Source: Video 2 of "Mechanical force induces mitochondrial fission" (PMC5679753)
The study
The authors ask how mitochondria cope with physical disturbance in a crowded cytoplasm. They film mitochondria in cultured cells that contain motile bacteria, are pressed with an atomic force microscope tip, or grow on uneven surfaces.

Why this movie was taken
Shigella flexneri in the cytoplasm can polymerise host actin into comet tails and move quickly through the cell, so it serves as a moving object that may meet mitochondria. The cells are live COS7 cells with no gene depletion, expressing mtBFP (mitochondrial matrix, shown red) and GFP-Lifeact (actin, green), infected with GFP-labelled S. flexneri (also green, so bacteria and actin share a colour). Imaged by confocal microscopy. Title cards ("Example 1" is the first) introduce separate examples. In the last frame the left panel is in colour and the right panel appears to show the mitochondrial signal alone in inverted grey (dark = bright signal). A clock is printed, apparently min:s; it probably restarts for each example. Blue and orange arrowheads are the authors' marks on mitochondria of interest. Frame interval not stated. Scale bar 2 µm.

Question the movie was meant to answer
What happens, if anything, to the position, shape, matrix signal and continuity of mitochondria around motile bacteria, where and when?

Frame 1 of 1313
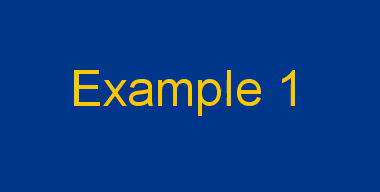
The COS7 cell holds a network of tubular mitochondria that normally travel on microtubules and continually fuse and divide. In other work, division typically begins where ER tubules and actin constrict the tubule, and the dynamin-related GTPase Drp1, recruited by adaptors such as Mff, then completes the cut. *Shigella* brings a moving object into this crowded cytoplasm: its pole-localised surface protein IcsA recruits host N-WASP, which activates Arp2/3, and the growing actin tail pushes the bacterium forward, typically at a fraction of a micrometre per second. The experiment asks whether a mitochondrion in its path is pushed aside, bent, squeezed or divided. Because no gene has been depleted, the fission machinery should be available to respond.

mtBFP fills the matrix, so it will report tubule shape and thinning. A gap in it would suggest division, but could also be a tight constriction or a tubule leaving the focal plane; separate movement of the two ends would be stronger evidence. Bacteria and Lifeact-labelled actin share GFP, so rod shape and motion must distinguish a bacterium from its tail.

This frame is only the "Example 1" title card, so the state of the cell, its mitochondria and any bacteria cannot yet be judged.

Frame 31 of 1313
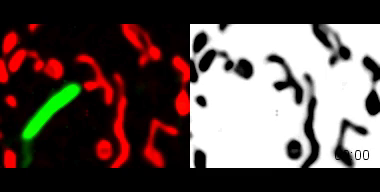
A single rod-shaped *Shigella* lies in the cytoplasm with one pole almost touching the short side arm of a branched mitochondrion. A faint GFP streak extends from its opposite pole, probably the Lifeact-labelled actin tail; if so, actin assembly there would drive the bacterium toward that mitochondrion. The clock reads 00:00, so motion and contact force cannot yet be judged.

The mitochondria in this plane are less of a continuous network than my first note implied: branched and long tubules lie among short, rounded bodies, one with a dim centre. *Shigella* infection has been reported to fragment mitochondria, but these could also be ordinary variation or tubules cut by the optical section.

The branched mitochondrion's matrix is continuous, although its upper arm narrows toward the junction. The long tubule beyond it already has a thin, dim stretch near its upper end, either constricted or out of focus. Because both are present at the start, neither can be credited to a push seen in this movie.

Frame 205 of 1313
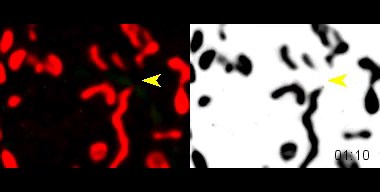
Actin-driven *Shigella* ploughs through several mitochondria, and their matrix pinches and separates along its path. The trailing GFP streak is indeed an actin tail: it extends along the bacterium's track as the cell advances about a body length or more every 20 s, then largely fades by 01:05 as the actin disassembles.

By 00:20 the branched mitochondrion has lost its upper arm, while the long tubule's upper end is stretched into a faint strand around the bacterium. This strand breaks up only after the bacterium passes, leaving a tapered tip and a separate short fragment. The bent mitochondrion also thins and beads near the passing bacterium, then leaves a detached dumbbell.

The ends stay apart and reposition independently, favouring division over simple loss of focus. Thinning before separation suggests that force narrows the tubule and Drp1 then probably cuts it, although direct tearing remains possible. The narrow stretches present at the start may have been predisposed sites. Mitochondria away from the track mostly keep their form.

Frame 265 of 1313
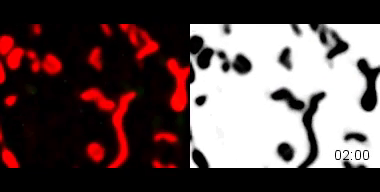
With the bacterium gone and its actin tail reduced to faint traces, the mitochondria relax, but the separated pieces do not rejoin. The long tubule's drawn-out tip thickens and blunts by 02:00, probably as membrane tension and curvature redistribute the membrane and matrix. The short fragment beyond the former break drifts farther away, and the tubule does not follow. This independent movement strengthens the case for division over a hidden thin connection.

The detached dumbbell evens out into a curved rod. To the side of the track, another mitochondrion had a narrow neck above its pear-shaped end from the first frame, before the bacterium came near, so the push did not make it. That neck is already refilling at 01:10, is fully open by 01:30 and stays so. It shows that an ordinary constriction can reopen without division, but says little about what a bacterial push does.

The neighbouring bent fragment flexes without dividing, and no new lasting cut appears, consistent with divisions being concentrated around the bacterium's passage.

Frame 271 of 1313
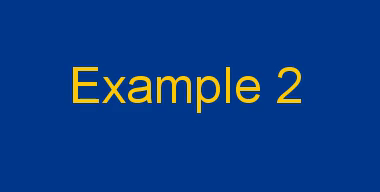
The first recorded encounter ends with its mitochondria still divided: at 02:00 the long tubule kept a blunt free end, and the pieces cut around the bacterium's passage had not visibly rejoined. Fusion could still reconnect them later, so the movie shows only that the breaks outlasted the push within this window.

This frame is the "Example 2" title card, so it shows no cell, and nothing seen next continues from those mitochondria. The second encounter is an independent test of whether *Shigella* narrows a tubule before its matrix separates, and whether breaks again cluster where the bacterium passes. A tubule that bends or slides aside intact would show that contact alone is not enough. Drp1 is not labelled here, so its role in the cuts remains an inference.

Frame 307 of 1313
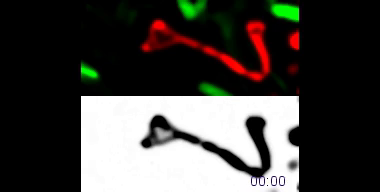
The second cell starts with one long mitochondrion among several *Shigella*, none visibly touching it at 00:00. Its matrix appears continuous from a club-shaped end, around a sharp bend, along the longer arm to a triangular end with a dim centre. That end is probably a tubule looped back on itself or a locally flattened region, so the dim centre need not be a break.

The longer arm already has a short, narrow neck where mtBFP thins but still bridges the two sides. With no bacterium against it, the neck may be an ordinary ER- or actin-associated constriction, a transient fluctuation, or the trace of an earlier push. A later cut there would suggest a predisposed site, whereas a cut elsewhere, where a bacterium passes, would tie division more closely to contact.

Faint Lifeact signal between the two arms could be an actin tail or host actin. A single time point cannot show which bacteria are moving.

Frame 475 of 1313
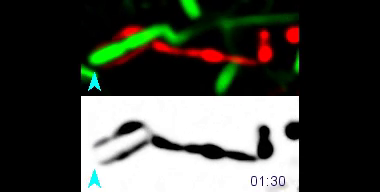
Two *Shigella* strike this mitochondrion almost together. One drives its leading pole into the triangular end from about 00:45 and stretches it into two thin strands along its flanks; its long actin tail confirms the propulsion. By 01:15 the matrix ahead of the pole is barely visible, and by 01:30 mtBFP no longer bridges the strands. They have not yet sprung back, so membrane too thin to show may still join them. The bacterium stalls after 01:15 as its tail kinks, perhaps because the stretched mitochondrion or something ahead resists it.

The other had moved in between the two arms, pressed into the bend and crossed the short arm at 00:40, coming out on its far side. The full tubule there drops by 00:45 to a narrow neck, which still carries matrix at 01:30, while the short arm rounds into a pear shape.

The longer arm beads along its length at 00:45, then smooths into fewer swellings. With contacts at both ends just before, this pearling may reflect raised membrane tension, or a calcium or osmotic change. The starting neck has not divided by 01:30, so predisposition alone was insufficient here.

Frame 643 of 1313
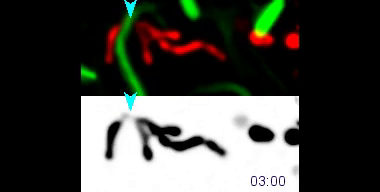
The *Shigella* passes out through the mitochondrion's pushed end: the two strands are divided there. From 01:35 their tips stay apart, and as the bacterium pivots and leaves between them they retract; one tip rounds into a bulb. Once past, it moves off quickly, consistent with the stretched end having held it back. Its actin tail remains between the strands, under the mitochondrial bridge that joined them. That bridge thins further from 01:50 but still carries a faint, steady thread of matrix at 03:00, so it is a fine tether, not yet cut.

A second break opens at the bend. The neck left where the other bacterium crossed the short arm keeps its matrix until 01:40, then parts by 01:45, about a minute after that crossing. Another bacterium lies just below it at that time, so a fresh nudge may have helped. The freed longer arm buckles, probably as tension is released. It pinches at the fold by 02:35, and by 02:55 two ends lie side by side, still touching: a further division or a tight fold.

Another *Shigella* now presses on the rounded short arm, which flattens without dividing.

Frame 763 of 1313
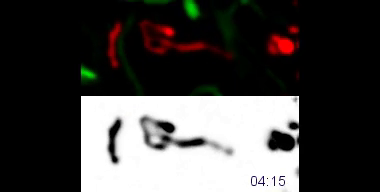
The bridge over the old actin tail is now cut. Its faint thread of matrix, present at 03:00, is lost by 03:05, well after the bacterium left. A short stub still points off the outer strand until about 03:45, then withdraws, and that strand straightens into an independent rod. The tail between the pieces fades steadily as its actin disassembles, yet they do not rejoin, so the gap does not depend on a dense tail holding them apart.

The *Shigella* that had pressed the short arm moves across it without dividing it, and one, most likely the same, hits the longer arm's free end at 03:15 and bends it almost at right angles. By 03:30 it has left and the end has swung back, still continuous: contact alone is not enough to divide a mitochondrion. That end dims briefly at 03:25 and 03:35, recovers, then stays thin and dim from 04:00. Because other mitochondria here dim at the same time, drift out of focus is at least part of the cause.

The inner strand curls back against the folded arm, forming a small loop; whether its tip fuses or merely touches is unresolved. The rounded short arm shifts away and clusters with neighbouring rounded mitochondria, also without visible fusion.

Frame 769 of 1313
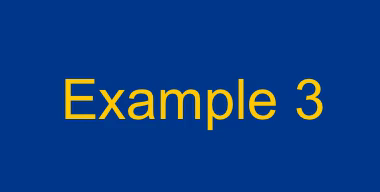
The second encounter ends with its mitochondrion in separate pieces: at 04:15 the outer strand is still a free rod, well apart from the folded longer arm. That arm's far end remains joined to the rest by a thin, dim stretch of matrix ending in a small knob. The recording stops before that stretch either parts or refills, so it cannot be counted as a division.

This frame is the "Example 3" title card, so it shows no cell, and what follows should be read as a new encounter. The first two examples agree that *Shigella* can stretch and thin a tubule before its matrix separates. They also show that some constrictions reopen and some hits only bend a tubule. A third encounter can test whether division depends on sustained squeezing or stretching rather than brief contact, which is still my guess. Whether Drp1 makes the cut remains untested here.

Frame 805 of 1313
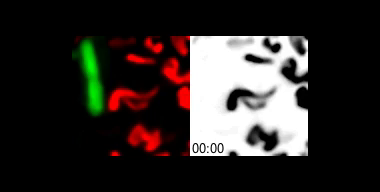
The third encounter begins with a long *Shigella* lying beside a hooked mitochondrion, close to its thick end but not visibly touching it at 00:00. The rod narrows slightly at mid-length, so it is probably a cell preparing to divide, or two daughters still end to end. No distinct actin tail extends from either pole in this plane, so whether it is moving, and which way, cannot yet be judged.

The mitochondrion's matrix is bright around the hook, then tapers into a dim strand, with a second faint strand curving beneath it. These could be thin branches, a partly open loop or tubule leaving the focal plane. Because they exist before any visible contact, their thinness cannot be credited to this bacterium, although an earlier push is possible. The thick hook is the more useful test: new narrowing there during contact would support force-induced constriction.

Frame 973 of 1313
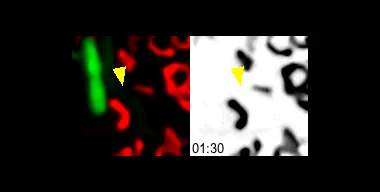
A second, actin-propelled *Shigella* breaks the hooked mitochondrion in two places; the long one I was watching stays put and proves to be a bystander. At 00:20 the mitochondrion has drawn out into a thin, beaded tubule that just reaches a larger neighbour, with the newcomer beside it. As the bacterium runs alongside at 00:25, that tubule parts: a short piece stays with the hook, and a dim fragment stays with the neighbour, then comes free and drifts off from 00:30. This break is quick and follows a stretch, so the contact with the neighbour, fused or not, lasted only seconds.

The bacterium's pole then pushes into the inside of the hook, and by 00:35 it lies across the bend. The matrix there narrows to a faint link that outlasts the bacterium's passage, to about 01:10–01:15, and is gone by 01:20. By 01:30 the thick rod has bent and moved back while the short piece has shifted, so they are now independent. The bend was bright earlier, supporting force-induced thinning; the delay fits later cutting, probably by Drp1, better than instant tearing.

The actin tail fades in the gap without the pieces rejoining.

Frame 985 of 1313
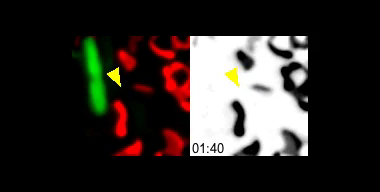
The divided mitochondrion relaxes without rejoining. Its thick rod straightens steadily from a bent shape between 01:30 and 01:40, with its far end extending away from the break, while the short, dim piece across the gap hardly moves. The two have no visible mechanical coupling, which supports complete division over a hidden tether. The straightening is probably elastic recovery of the membrane, perhaps helped by a pull along microtubules. The rod's matrix stays bright and even, so this piece shows no sign of losing its contents through a tear.

The actin tail beside the rod disassembles almost completely, so a dense actin barrier is unlikely to be what keeps the ends apart. The long *Shigella* remains still.

Away from the break, a small rounded mitochondrion approaches its larger neighbour, touches it by 01:35 and shares one outline at 01:40. This may be fusion, but overlap looks the same without evidence of matrix mixing.

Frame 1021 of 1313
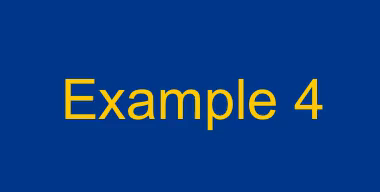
The third encounter closes with the mitochondrion still divided: at 01:40 its thick, evenly filled rod and the short, dim piece lie well apart, with no matrix between them. Any later re-fusion falls outside the recording.

This frame is the "Example 4" title card, so it shows no cell, and what follows should be read as a new encounter. Across three examples, a tubule that *Shigella* crosses or stretches first thins, and its matrix then separates at or near that site, sometimes only after the bacterium has moved on. That lag suits a cut by recruited machinery, probably Drp1, better than instant tearing, but Drp1 is neither labelled nor removed here. The authors presumably chose these examples because they show division, so they cannot tell us how often an encounter ends that way. The fourth is most useful if the mitochondrion is intact before contact and its thinning can be timed against the bacterium's passage.

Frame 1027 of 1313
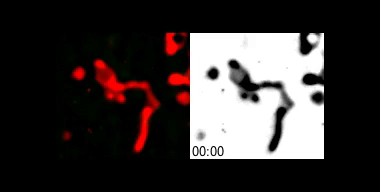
The fourth encounter starts before any bacterium reaches the mitochondrion: at 00:00 no *Shigella* rod or actin tail is visible in this plane, so this is the baseline I hoped for, although an earlier push or a bacterium out of focus cannot be excluded. One long mitochondrion appears continuous, from a broad end through a thin tubule to a thick, evenly filled rod.

The mtBFP signal dims where the thin tubule bends toward the rod, and the link there makes a sharp kink. The matrix may be narrowed there, or that stretch may lie partly out of focus; the rod's blunt tip could even overlap a separate tubule. A later break at this weak link would therefore point partly to a predisposed site, whereas one in a brighter stretch would implicate contact more strongly.

The broad end has a dim patch, probably a flattened region or a looped tubule. No GFP fills it, so a bacterium is unlikely to be lodged there.

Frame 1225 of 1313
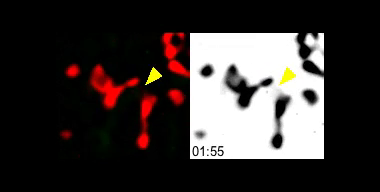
A fast, actin-driven *Shigella* crosses the mitochondrion, which narrows at the crossing but separates clearly only after the bacterium has left. At 00:15 the bacterium, probably a dividing pair joined end to end, lies across the bend. By 00:30 it has moved past and left a curved actin tail, with only a faint matrix strand under the tail. The strand is barely detectable at 00:55 and a haze still spans the gap at 01:25. By 01:50 the thin arm has swung away, and its tip rounds into a bulb by 01:55, supporting true division.

This lag of about a minute fits squeezing followed by a cut, probably by Drp1, although slow failure of a stretched tether remains possible. The break lies beside the stretch that was dim at the start, so predisposition is not excluded. The kink itself holds: the dim segment moves with the rod and fills out, arguing against mere overlap.

Away from the crossing, the rod thins at mid-length by 01:25, leaving a terminal bulb. This neck is still bridged at 01:55, so it may yet divide or reopen.

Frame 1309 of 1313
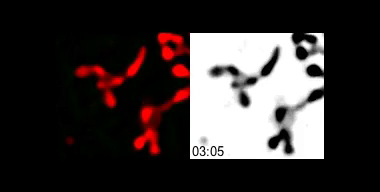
The mitochondrion cut at the crossing stays divided while its pieces resume remodelling. The broad piece's loop opens into two arms by 02:30, supporting my looped-tubule reading. A small rounded mitochondrion meets one arm by 02:40 and still shares its outline at 03:05, so fusion is likely but unproven without matrix mixing. The thin arm either lengthens quickly after 02:50, perhaps by microtubule-based pulling, or meets another tubule end to end.

The rod's neck partly refills, then kinks and narrows again by 02:40–02:50, with no bacterium against it. It keeps a matrix bridge throughout, unlike the crossing, where the matrix all but vanished, so no second division is shown. This looks like a constriction that tightens and relaxes repeatedly, either ordinary or a delayed effect of the earlier disturbance. Other tubules then approach both halves, with possible fusion.

Another *Shigella* passes alongside between 02:05 and 02:50, probably nudging the rounded mitochondrion, without a visible cut. Proximity alone is therefore not enough, while fragments seem able to make new contacts even as the original break persists.

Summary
*Shigella* polymerises host actin into a tail and drives itself through the COS7 cytoplasm, where it squeezes, stretches and bends mitochondria. In Example 1 it ploughs through several tubules: one arm is cut off by about 00:20, a stretched strand parts at about 01:00, after the bacterium has passed, and the pieces are still separate at 02:00. In Example 2 one bacterium pushes into a mitochondrion's end, drawing it into two strands that no longer meet by 01:30; the bridge left between them is lost by 03:05. A second bacterium crosses the bend at 00:40; a narrow neck remains there and parts by 01:45. In Example 3 a thin tubule parts at 00:25–00:30 as a bacterium runs alongside; the bacterium then crosses the hook at 00:35, where a faint link lasts to about 01:15. In Example 4 the crossing is at 00:15, with clear separation by 01:50. Afterwards the ends round up, straighten or drift, and the original breaks do not visibly rejoin. In the same study's Video 4, labelled Drp1 gathers where a bacterium crossed and the matrix parts there afterwards; in this movie Drp1's role is an inference.

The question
Partly answered. Motile *Shigella* displaces and bends mitochondria, thins their matrix signal where it crosses or pushes, and is followed by loss of continuity at or near that site within seconds to about a minute or more (frames 205, 475, 643, 973, 1225). Independent movement and rounding of the ends support true division (frames 265, 763, 985, 1309). Matrix loss alone would not, because pulled tubules can keep outer membrane without matrix (PMC10998583). Contact does not always divide: a tubule hit at 03:15 in Example 2 swings back intact, and the short arm is crossed again without dividing. Selected examples without a matched bacterium-free control cannot give frequency or fully prove cause, and an unlabelled, undepleted Drp1 leaves the cutting mechanism untested here.

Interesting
1. Separation often lags passage by about a minute: at the bend in Example 2 (00:40 to 01:45), at the hook in Example 3 (00:35 to about 01:20) and at the crossing in Example 4. The thin tubule in Example 3 parts within seconds. Squeezing may trigger recruited fission machinery, whereas sharp stretching may break a tubule faster. Fairly sure of the lags, less of the cause. Test: film labelled Drp1 with an outer-membrane marker, with and without Drp1 or Mff depletion.

2. Some hits only bend the tubule. Division may need enough narrowing, for long enough. Fairly sure of the outcomes; a threshold is a guess, although in other work sustained pulling promoted fission more than transient pulling (PMC10998583). Test: apply graded force and duration with an atomic force microscope tip, and score division against tubule diameter.

3. Constrictions also come and go without a bacterium against them: a neck present from the start of Example 1 reopens by 01:30, and the rod in Example 4 necks, partly refills and necks again without losing its matrix bridge. The beading in Example 2 at 00:45 is different, since bacteria had just struck both ends of that mitochondrion. Tension or calcium might spread along the tubule, but ordinary remodelling is equally possible. Low confidence. Test: image calcium and membrane-tension sensors, and compare with uncontacted mitochondria in the same cells.

